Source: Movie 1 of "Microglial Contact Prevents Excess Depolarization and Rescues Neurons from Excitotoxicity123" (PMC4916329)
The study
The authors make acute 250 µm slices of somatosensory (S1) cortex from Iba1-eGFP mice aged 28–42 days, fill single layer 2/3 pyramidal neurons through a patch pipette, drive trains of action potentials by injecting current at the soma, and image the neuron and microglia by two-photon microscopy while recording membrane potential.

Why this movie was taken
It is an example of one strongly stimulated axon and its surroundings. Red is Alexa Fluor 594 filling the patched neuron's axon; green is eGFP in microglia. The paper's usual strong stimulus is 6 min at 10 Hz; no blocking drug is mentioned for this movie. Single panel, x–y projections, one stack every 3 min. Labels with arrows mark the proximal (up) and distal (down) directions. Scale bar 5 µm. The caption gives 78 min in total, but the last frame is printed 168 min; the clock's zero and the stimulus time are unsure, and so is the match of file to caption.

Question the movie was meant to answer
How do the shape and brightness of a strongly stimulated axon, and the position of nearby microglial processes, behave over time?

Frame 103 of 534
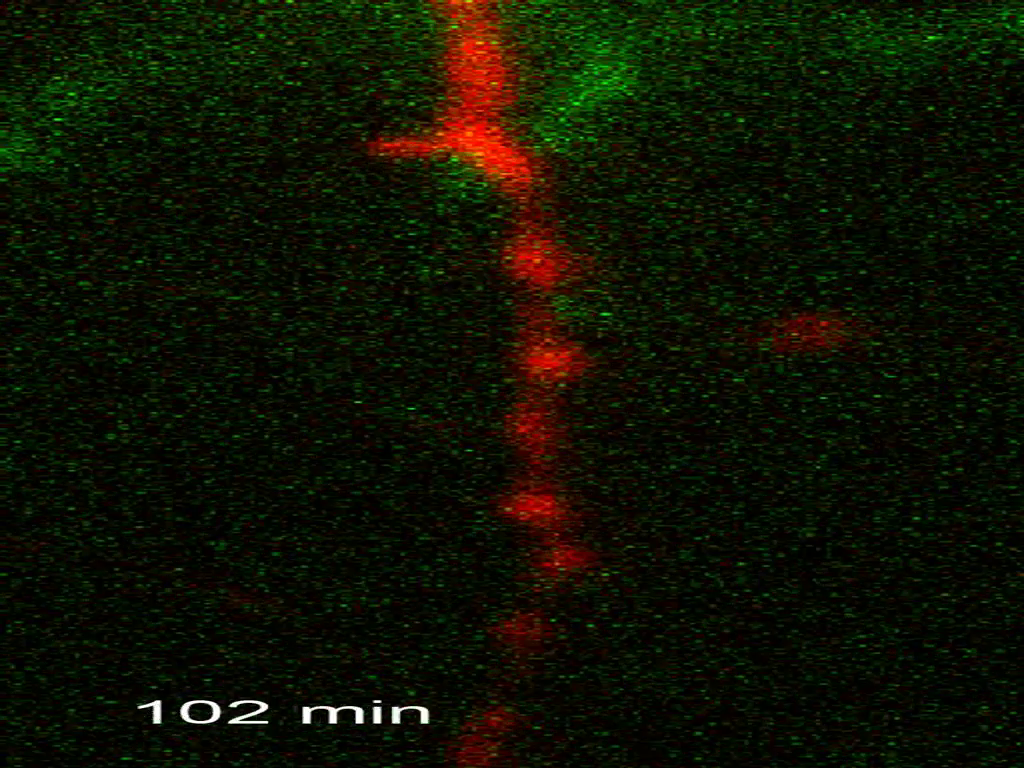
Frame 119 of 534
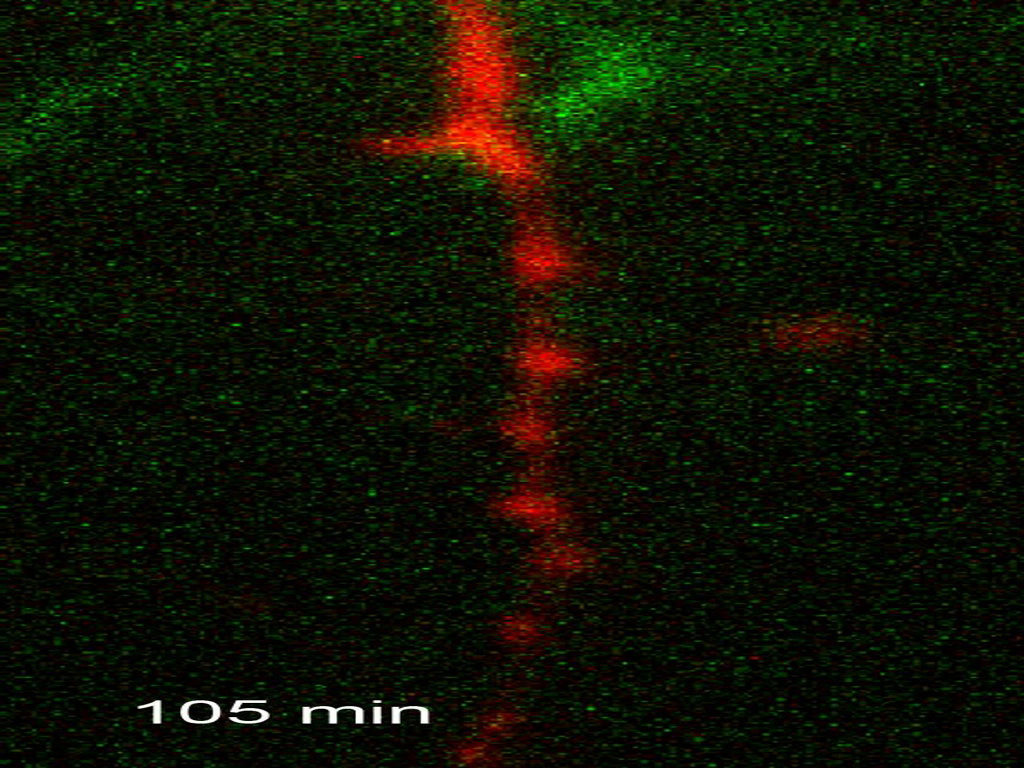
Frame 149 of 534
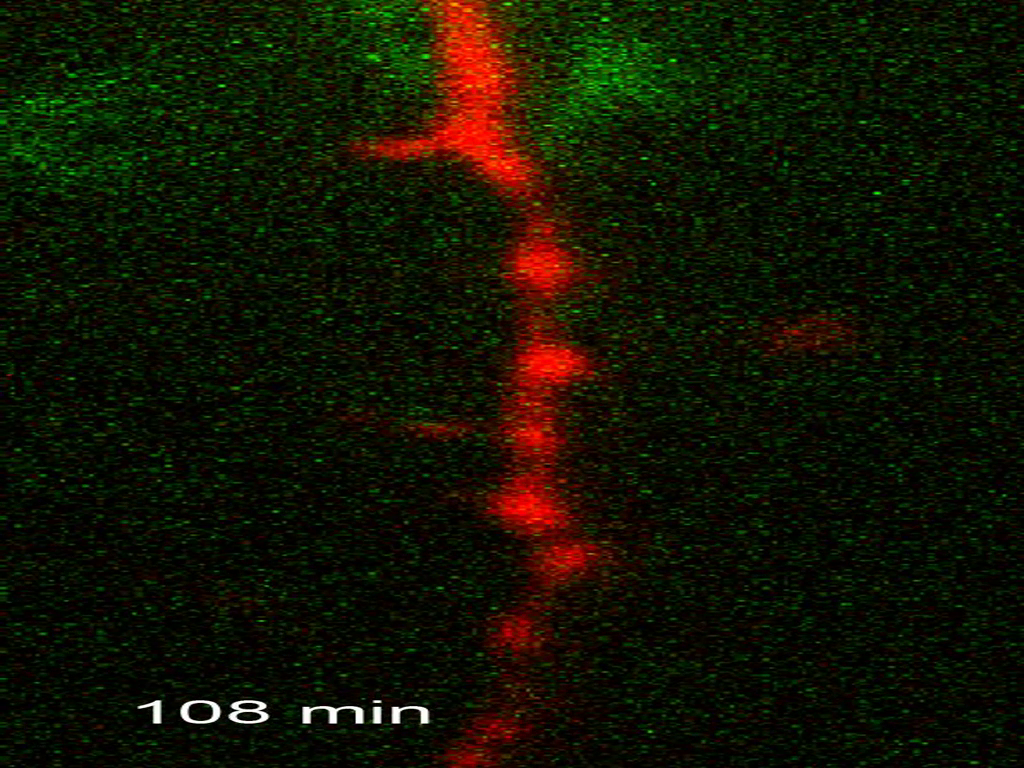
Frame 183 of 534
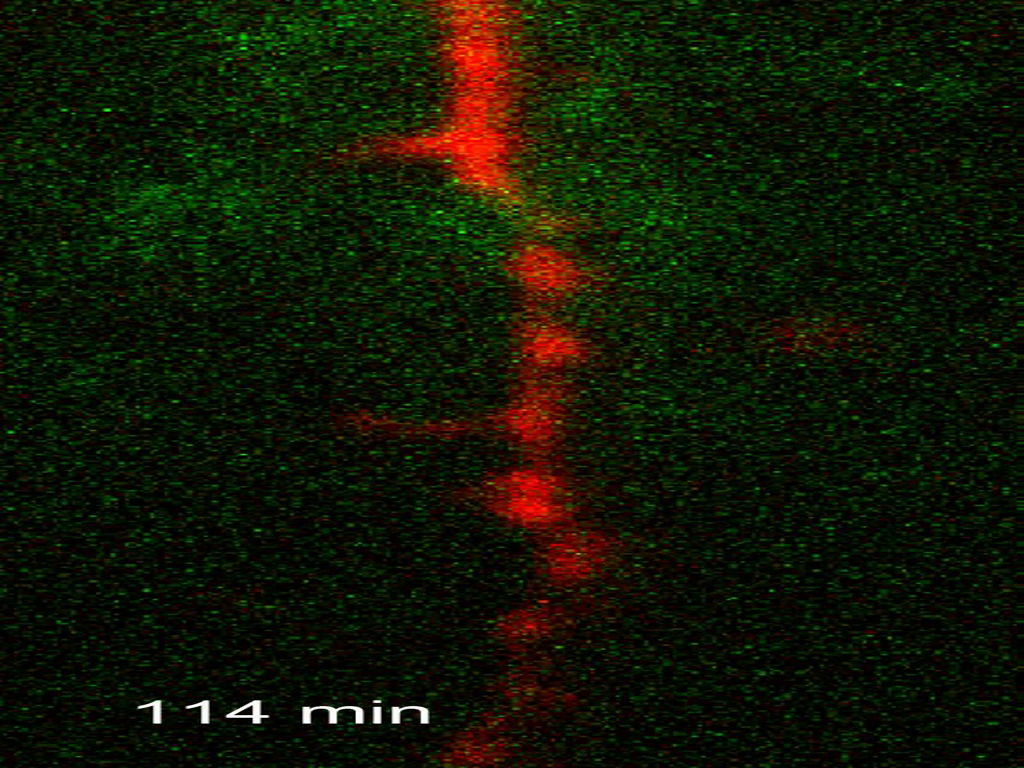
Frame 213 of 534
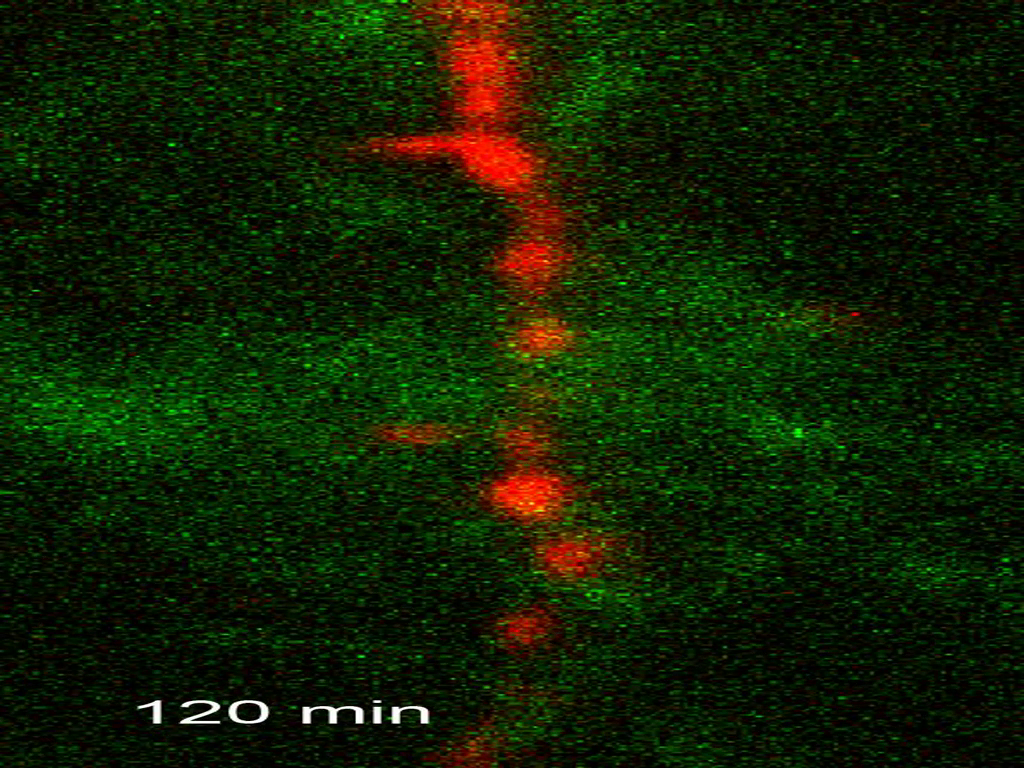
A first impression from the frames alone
The axon brightens and widens about 12 min before microglia build up across it. Seen: at 105 min the beads and links beyond the bend are modest. At 108 min the whole beaded stretch is much brighter and its links look wider, while bead positions hold. It stays brighter than at 105 min through later stacks. Diffuse eGFP reaches the axon at 111-117 min, crosses the beads broadly at 120 min and becomes dense from 123 min. Known: ion loading can swell axons, and swollen or stressed cells can release purines and other signals that steer microglial processes. Inference: a late axonal swelling could be the local trigger for microglial convergence. The sudden onset would then need explaining, because it comes long after any stimulus if the clock starts at stimulation. One axon gives order, not cause, and a depth change could imitate swelling.

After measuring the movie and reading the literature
Stimulated axon swells, then microglia gather on it
In one driven nerve fibre the dye signal jumped, most likely because the fibre swelled, and microglial processes piled onto it 9 to 15 minutes later, the sequence the authors made this movie to show.

In the one axon of Movie 1, dye signal jumps between 105 and 108 min and microglia later build up on it. Before the jump the beaded stretch was steady (SD 3.5%); it then reached 1.75 times baseline, fell to 1.26 at 111 and recovered to about 1.4-1.5. All 19 of 19 bands rose at 108, and 14-16 of 19 stayed raised to 120. The gain is small in the shaft and up to 2.5-fold in distal links; a side branch lights up too. Apparent widening, 3-6 pixels on 48, is below the optical resolution and proves nothing alone.

True volume cannot be tested without the z-stacks. Some measurements complicate it: bead 2 falls back below baseline by 111, the shaft was already rising, and a fading satellite object has its largest drop at 108. But the green scene and bead rows do not jump then, and background noise is unchanged. Swelling remains most likely.

Microglial green rises above its surroundings on the upper beads at 117 min, on the lower beads at 120, and is dense at 123: a delay of 9-15 min. The earlier lower-axon haze is field-wide. One process already touched the bend.

The late onset is probably a clock matter. The 78 min, 27-stack window equals that of Figure 3B and Movie 2, putting 108 within one stack of stimulus onset. This is inferred, aligning the traces did not confirm it, and a late event as in Figure 4A is the alternative.

Movie 2 repeats the order distally: axon red rises by 12 min, microglial green by 21. Mid-axon swells without a microglial rise above its high baseline. The basal dendrite does not brighten.

The paper already says this: Movie 1's caption describes volume increase followed by microglial contact, and the text gives a 0-15 min delay with microglia never leading (n=7). Figures 1, 3 and 5 plot it, and Figure 2 shows recruitment, but not swelling, lost under anion-channel or purinergic block. 'Swelling as trigger' is the authors' conclusion; these movies show order, not cause. Only the two-phase, distally graded rise is unplotted for this axon, and Figures 3B and 5B show similar shapes. I score it as already in the source paper.

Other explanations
1. Depth or focus change as main cause, about 0.12. For: one-step onset; side branch appears; the satellite's largest single drop is at 108. Against: the green scene does not jump at 108 (stack-to-stack correlation 0.83, against 0.88-0.95 before and 0.59-0.64 at 111-117), red pattern correlation stays 0.949, bead rows move 0-9 px, projections span 15-20 planes. Depth change could still add to the 108 spike, and the green decorrelation at 111-117 could be drift or microglial movement.
2. Gain or display change, about 0.02. Against: background SD 7.07 at 105 and 108, shaft +16%, satellite falls.
3. Dye redistribution without volume change, about 0.1. For: distal gradient; shaft rising before 108. Against: flat distal signal for 15 min, then a jump that partly reverses.
4. Late spontaneous swelling long after the stimulus, as in Figure 4A: about 0.3, as a rival for timing only. It is also the paper's phenomenon.
5. Overlying microglia cause the red change. Against: axon-specific green is at baseline at 108 (1.8 against 1.3 +/- 0.7).

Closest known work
PMC4916329 (opened; the source) is the nearest: same movie, same order, same delay range, same mechanism. Left over: only this axon's unplotted one-stack spike and distal gradient.
PMC5237828 (opened, passages): seizure- or glutamate-induced convergence, directed to dendrites and not needing action potentials; cites the source as the axon-directed, spike-dependent form.
PMC8128155 (opened, passages): review of microglial convergence on axons, including injured swellings; cites the source.
PMC11326398 (not opened; abstract opening only): convergence on injured axonal swellings in human post-mortem tissue, without live timing.
Fields and Ni 2010 is known only through the source's Discussion; my search did not return it.

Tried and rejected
Gain or display rescaling; clipping (0.2% of pixels); bleed-through (green over beads 8.7 to 9.1 at 108); repeated or spliced frames (27 held stacks); drift or scene jump at 108. My first reading that microglia were axon-specific on the upper beads at 114 min (6 min delay) failed: 10.2 lies within the baseline 8.6 +/- 4.2. Aligning Movie 1's red trace to Movie 2's at lags of -9 to +9 min gave no useful match (r -0.62 to 0.14), so the shared window is not confirmed by the traces; microglial masking and loss of Movie 1's distal axon may explain it. Figure 3A is not this axon: its blob is gone at 36 min while Movie 1's mass persists.

